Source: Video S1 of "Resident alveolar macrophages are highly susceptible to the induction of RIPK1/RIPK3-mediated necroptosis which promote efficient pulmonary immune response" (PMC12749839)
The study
The authors look for compounds that could act as vaccine adjuvants in the lung, and test how mouse alveolar macrophages respond to emricasan, a pan-caspase inhibitor.

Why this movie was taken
It follows single cells by live-cell imaging of secretion activity (LCI-S). Alveolar macrophages cultured from the lungs of wild-type C57BL/6J mice are in medium with 40 μM emricasan. One combined panel: grey is differential interference contrast (DIC); cyan is IL-1α outside the cell, detected by TIRF illumination with a fluorescent antibody on a surface coated with anti-IL-1α antibody; magenta is SYTOX Orange, a dye that stains the nuclei of dead cells (cells with a permeable plasma membrane). The printed clock runs from 0.880 to 4.068 h over 28 frames (about 7 min apart if evenly spaced). Emricasan medium was added immediately before observation; whether clock zero is exactly that moment is not stated. Scale bar 20 μm.

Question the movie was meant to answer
What happens over time to the cell's shape, its membrane permeability and extracellular IL-1α, and how are these related in time?

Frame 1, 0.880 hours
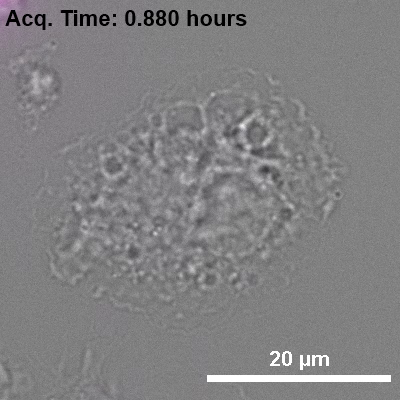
The alveolar macrophage at the centre is alive and well attached, with its plasma membrane still sealed. It lies flat, over 30 μm across, inside a thin, ruffled lamella. Its cytoplasm is packed with granules and round, clear-centred vacuoles, probably endosomes and phagosomes, as expected of a cell that clears inhaled particles and surfactant from the airspaces. The smoother, outlined area right of centre is probably the nucleus; SYTOX Orange has not stained it, so the membrane still keeps the dye out. The only SYTOX signal is at the upper-left edge of the field, probably from a neighbour that is already dead.

IL-1α lacks a secretion signal and is active even as its full-length precursor, so in other cells it acts as an alarm when a damaged membrane lets it out. The antibody-coated surface shows no captured IL-1α around this cell, so any store it holds remains inside.

Emricasan blocks caspases. In other cells, losing caspase-8 activity can free RIPK1 and RIPK3 to activate MLKL, which permeabilises the membrane (necroptosis). The movie can test whether this macrophage changes shape, admits dye and releases IL-1α, and in what order, but it does not identify the pathway.

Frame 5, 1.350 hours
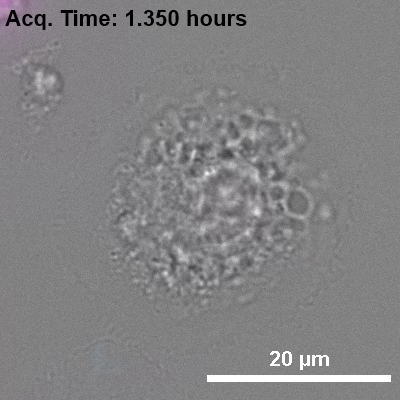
The macrophage is losing its spread shape while its membrane still appears to exclude dye. Until about 1.1 h its lamella ruffles and its vacuoles shift position, so the actin cortex and vesicle traffic are working. The lamella then fades to faint remnants, while the granular body draws in from over 30 to about 22 μm across and the nucleus becomes rounder and sharper. Loss of adhesion and actin support would explain this, though rounding alone does not prove death.

A very faint SYTOX tint lies over the nucleus from about 1.1–1.2 h, but it does not grow and is close to the background glow from the dead neighbour, so it is not evidence of a leak.

No captured IL-1α surrounds this cell. Small spots in the IL-1α channel appear beside a living neighbour's thin processes at 1.115 h, are gone at 1.232 h and reappear in another place at 1.350 h. Captured cytokine should stay where it binds, so these spots are more likely brief signal from the moving processes themselves, perhaps autofluorescence close to the glass, than secretion.

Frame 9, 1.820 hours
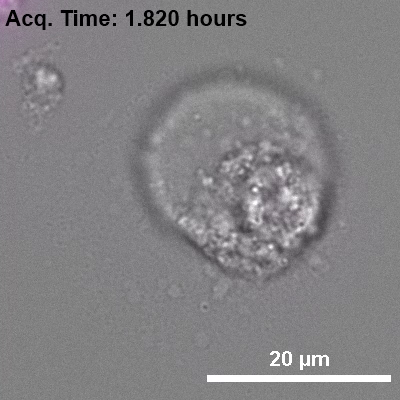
The macrophage has begun to bleb and balloon, and at the end of this interval its membrane may be just starting to admit dye. By 1.467 h a smooth membrane bulges around the granular core, leaving a clear margin, and the large vacuoles are no longer distinct. At 1.585 h several separate blebs protrude; over the next two frames they give way to one broad dome, with organelles crowded to the opposite side. Fine radial strands beside the cell are probably retraction fibres left as it rounded up.

The membrane has probably detached from a weakened actin cortex, letting cytosol and perhaps incoming water inflate it. The blurred rim suggests a taller cell, so its roughly 21 μm width does not measure swelling. Such ballooning fits necroptosis or another lytic death, but proves neither.

The SYTOX tint over the nucleus is flat through 1.703 h and rises slightly, for the first time, at 1.820 h. If it continues to rise, blebbing came first by about 20 minutes and dye entry began on an already ballooned membrane. No captured IL-1α surrounds the cell, so ballooning precedes detectable release.

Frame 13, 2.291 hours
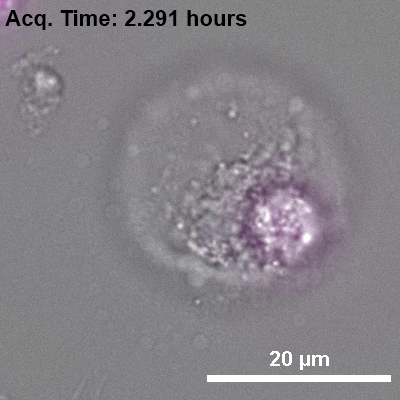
The macrophage's membrane has now become permeable: SYTOX Orange clearly marks the nucleus from 1.938 h and strengthens through 2.291 h, after ballooning began. The gradual rise suggests dye entering and binding DNA through a persistent leak, rather than filling the nucleus at once. The nucleus stays round and unfragmented, which argues against classical apoptosis, as expected with caspases blocked.

The balloon keeps expanding, from about 21 to 25 μm across, and now envelops the granular core on nearly every side. Water probably follows ions through the damaged membrane, while the organelles stay gathered around the nucleus. Small particles change place within the clear dome, consistent with thinned, fluid cytosol. The envelope has therefore not visibly collapsed, although its rim is fainter.

A trace of possible IL-1α signal lies beneath the granular cytoplasm at 2.291 h, too weak to call release. Small dye may pass before the larger cytokine, whose exit could need wider membrane damage. In pyroptosis and secondary necrosis NINJ1 makes that wider opening, but mouse fibroblasts and a mouse macrophage-like line did not need it to permeabilise in necroptosis (PMC10657445), so MLKL damage alone could be enough if this death is necroptotic.

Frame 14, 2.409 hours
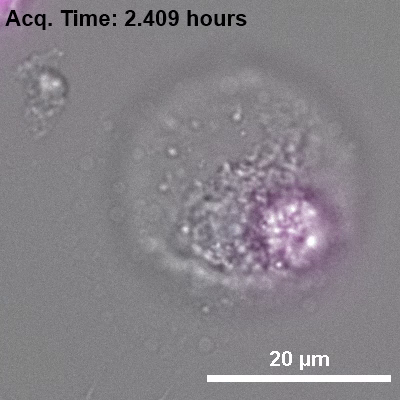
The macrophage is still leaking, but its swelling has slowed or stopped. SYTOX Orange strengthens modestly over the nucleus, so dye is still entering and binding DNA about half an hour after clear staining began. The nucleus keeps its round outline and does not fragment. The balloon stays near 25 μm across with a softer rim. Ions and water may now be passing through the damaged membrane with little net inflow, although growth in height would be missed here.

Small particles change position in the clear dome, while granules around the nucleus keep their arrangement. The thinned cytosol is therefore fluid, and the organelles are probably still held by remaining cytoskeleton or packed too tightly to disperse.

The faint IL-1α trace persists beneath the granular cytoplasm beside the nucleus, perhaps slightly clearer. Its recurrence in the same place makes early, local capture under the cell more plausible, but autofluorescence or detection antibody entering the leaky cell could also explain it. No IL-1α halo surrounds the cell, so substantial release still lags behind dye entry.

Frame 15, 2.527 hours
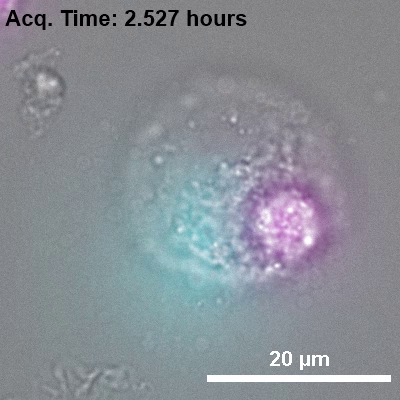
The macrophage is now releasing IL-1α. Within one frame interval of about 7 min, the faint trace gives way to a strong patch beneath the granular cytoplasm that extends past the cell edge and fades outward. Signal outside the cell cannot be autofluorescence or antibody that entered the cell, so at least this part is cytokine captured after diffusing away. Its position on the side away from the nucleus suggests a local exit there, although fluid flow or uneven access to the coated surface could also skew it.

SYTOX strengthens over the still-round nucleus by about three times its earlier step in the same interval, so the membrane has probably opened further. Release follows clear dye entry by about 35 min, which fits a small leak that widened enough to pass protein; membrane repair, which delays bursting in other necroptotic cells (PMC6203740), could have held it small until now. The balloon has stopped growing and its fainter rim is perhaps slightly drawn in, yet its outline persists, so the membrane need not collapse completely for IL-1α to escape.

In this same frame a living neighbour, nearly still for the previous hour, throws out a cluster of ruffled processes beside the release zone. It may be sensing the released contents, but one coincidence cannot show that.

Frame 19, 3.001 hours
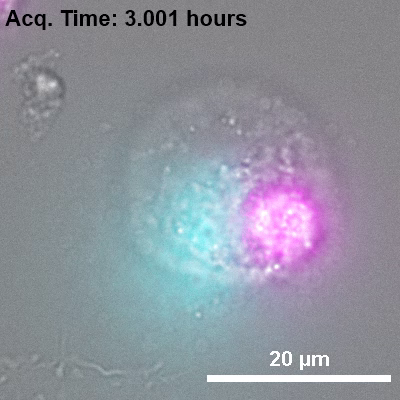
The macrophage has become a leaking corpse that is slowly deflating while its contents exchange with the medium. Captured IL-1α strengthens under the granular cytoplasm until about 2.76 h, then changes little, while its gradient still fades outward on the same side. Because the surface antibody accumulates cytokine, this slowing after the abrupt onset suggests that most of the freely soluble IL-1α left within about 15–20 min. In necroptotic fibroblast-like cells another alarmin, HMGB1, leaves either in a burst of about 7 min or over nearly two hours (PMC6203740); this release looks closer to the burst. Local antibody saturation could look the same. The unchanged skew favours a lasting local exit or uneven access to the surface over release all around the cell.

SYTOX keeps rising throughout, steeply until 2.763 h and more slowly after, so dye is still reaching DNA in a nucleus that stays round and unfragmented. The balloon, at its widest just before release, draws in slightly to about 24 μm across. Swelling has thus reversed as protein escaped, as expected if the proteins that held water inside can now leave. Most granules and dome particles hold their places, so remaining cytoskeleton or membrane probably anchors them.

The neighbour's thin processes withdraw and re-extend, so a cell in the same medium is still motile: death here is not synchronous.

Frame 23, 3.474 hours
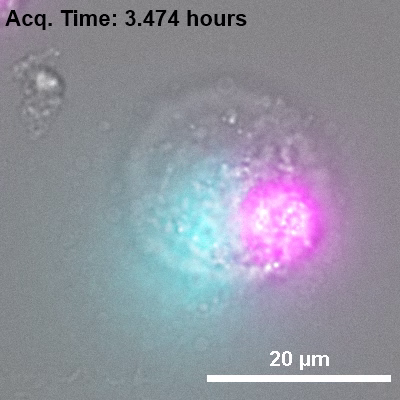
The dead macrophage keeps deflating slowly while dye still binds in its nucleus. SYTOX Orange rises gradually and fills the nuclear disc more evenly out to its edge, so DNA sites are still being occupied about 1.5 h after staining became clear, though the brightest parts are at the display limit, which also evens out the disc. Chromatin may also be loosening and exposing more DNA. The stained disc looks slightly wider, but the granules around it hold their places, so brighter glow explains this better than nuclear swelling. The nucleus remains in one piece.

Captured IL-1α keeps its strength and lopsided spread, with no clear second wave. This supports a release concentrated around 2.5–2.8 h, although saturated antibody could still hide a slow leak. The balloon narrows from about 24 to 22 μm across, its dome edge drawing toward particles that hold their places inside. The permeable envelope is therefore losing volume or settling, while the packed organelles and probably residual cytoskeleton keep the core from following it.

The neighbour's thin processes retract, briefly reappear near 3.36 h and largely withdraw again, so that cell is still motile.

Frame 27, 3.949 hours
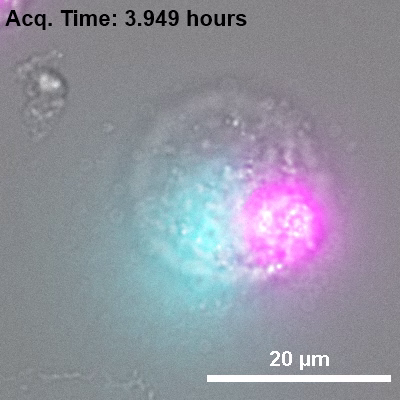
The dead macrophage has reached a near-steady end state, while a living neighbour briefly probes toward it. SYTOX Orange hardly rises further over the round, unfragmented nucleus, so dye binding is probably close to equilibrium with accessible DNA, although a saturated display could hide a further increase. Captured IL-1α keeps its strength and skew, again with no second wave. The envelope has nearly stopped shrinking at about 22 μm, partly deflated but still surrounding granules that hold their arrangement. Residual cytoskeleton probably still supports this corpse about two hours after clear dye entry.

At 3.593 h the neighbour extends a thick, curled process into the IL-1α-marked zone, stopping a few micrometres short of the corpse. By 3.711 h only thin branches remain nearby, and by 3.830 h they have drawn back. Such rapid turnover requires working actin, so this cell is still active in the same medium. Macrophages elsewhere find corpses through released nucleotides and surface "eat-me" lipids, but a single approach without contact or engulfment could equally be random exploration.

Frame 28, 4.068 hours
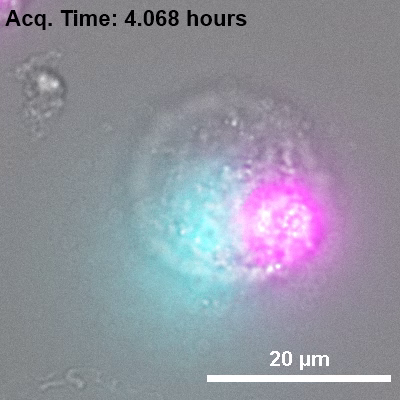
The dead macrophage does not visibly change over these last 7 minutes: SYTOX Orange over the round, single nucleus, captured IL-1α and the granule arrangement all hold steady inside the partly deflated envelope. The corpse has probably exchanged most of what it can with the medium, although saturated dye signal or capture antibody could hide slow leakage. The neighbour is still remodelling its edge, replacing thin branches with a curled, ruffle-like process, but it stays well short of the corpse and does not engulf it.

Across the movie, this cell lost its lamella by about 1.35 h, ballooned from about 1.47 h, first hinted at dye entry at 1.82 h, clearly admitted dye at 1.94 h and abruptly released IL-1α at about 2.53 h. Its balloon was widest just before release and then slowly shrank by about 15%. Shape failure thus preceded permeability, and dye entry preceded cytokine release by about 35 min. This order fits a lytic, necroptosis-like death with a widening membrane lesion, but one cell without RIPK3 or MLKL tests cannot establish the pathway.

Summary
An alveolar macrophage keeps its shape with an actin-supported cortex and holds IL-1α, which lacks a secretion signal, behind a sealed membrane. At 0.880 h this cell was spread, ruffled, vacuolated and SYTOX-negative. Its lamella was lost by about 1.35 h. From about 1.47 h it blebbed, then formed one balloon, probably as membrane detached from the cortex and water entered. SYTOX clearly marked the nucleus from 1.938 h while the balloon grew to about 25 μm. At 2.527 h captured IL-1α rose abruptly beneath and beyond the cell, reaching about 70% of its final level in one 7 min interval, as the SYTOX rise steepened about threefold. IL-1α levelled off after about 2.76 h and SYTOX rose more slowly. The balloon stopped growing at release and then shrank by about 15%, to about 22 μm, without breaking up; the nucleus stayed in one piece. The sequence suggests a lytic death in which a small leak widened. Necroptosis is a plausible but untested route: in primed mouse macrophages another pan-caspase inhibitor kills by RIPK1-dependent necroptosis and releases IL-1α (PMC4047367).

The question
The movie answers the order of events clearly for this cell: rounding (by 1.350 h), ballooning (1.467–1.820 h), clear dye entry (1.938 h), IL-1α outside the cell (2.527 h), then slow deflation. Release followed clear permeability by about 35 min. A first slight nuclear rise at 1.820 h and a weak trace under the cell from 2.291 h mean that the true onsets could be a little earlier, since both assays have detection limits. The movie only partly answers how the events are related: the order fits leakage through a damaged membrane but does not prove cause. One cell, without an untreated control here, cannot show that emricasan caused the death or which pathway acted.

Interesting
1. IL-1α release, a steeper SYTOX rise and the end of swelling came together, long after the first leak. The lesion may have widened from dye-sized to protein-sized, letting out the proteins that held water in. I am moderately confident; slow antibody capture could add delay. ESCRT-III component CHMP4B, which prolongs HMGB1 release and delays bursting in necroptotic cells, possibly by membrane repair (PMC6203740), could set the 35 min delay. NINJ1 is a weaker candidate if this is necroptosis, as mouse cells did not need it there (PMC10657445). Faster imaging with dextrans of graded size, and cells lacking MLKL or CHMP4B, would test this.

2. Captured IL-1α stayed skewed away from the nucleus. This could mean a local membrane exit, or that the dense nuclear region blocked antibody access to the surface; flow also remains possible. Retention on chromatin is less likely, since mouse IL-1α in another cell type was no more enriched in heterochromatin than free GFP (PMC6092330). The skew is clear but its cause is not. Tagged IL-1α, a second released protein and controlled flow would separate these.

3. A neighbour in the same medium had been nearly still for an hour, became active in the frame where IL-1α appeared, and at 3.593 h extended a process toward the corpse. Cells may differ in death-pathway protein levels, and the activity may reflect sensing. The change in motility is clear, but the neighbour was also active at the start, so sensing is a guess. Tracking many cells, staining for RIPK3 and MLKL, and blocking nucleotide or IL-1 receptors would test both.

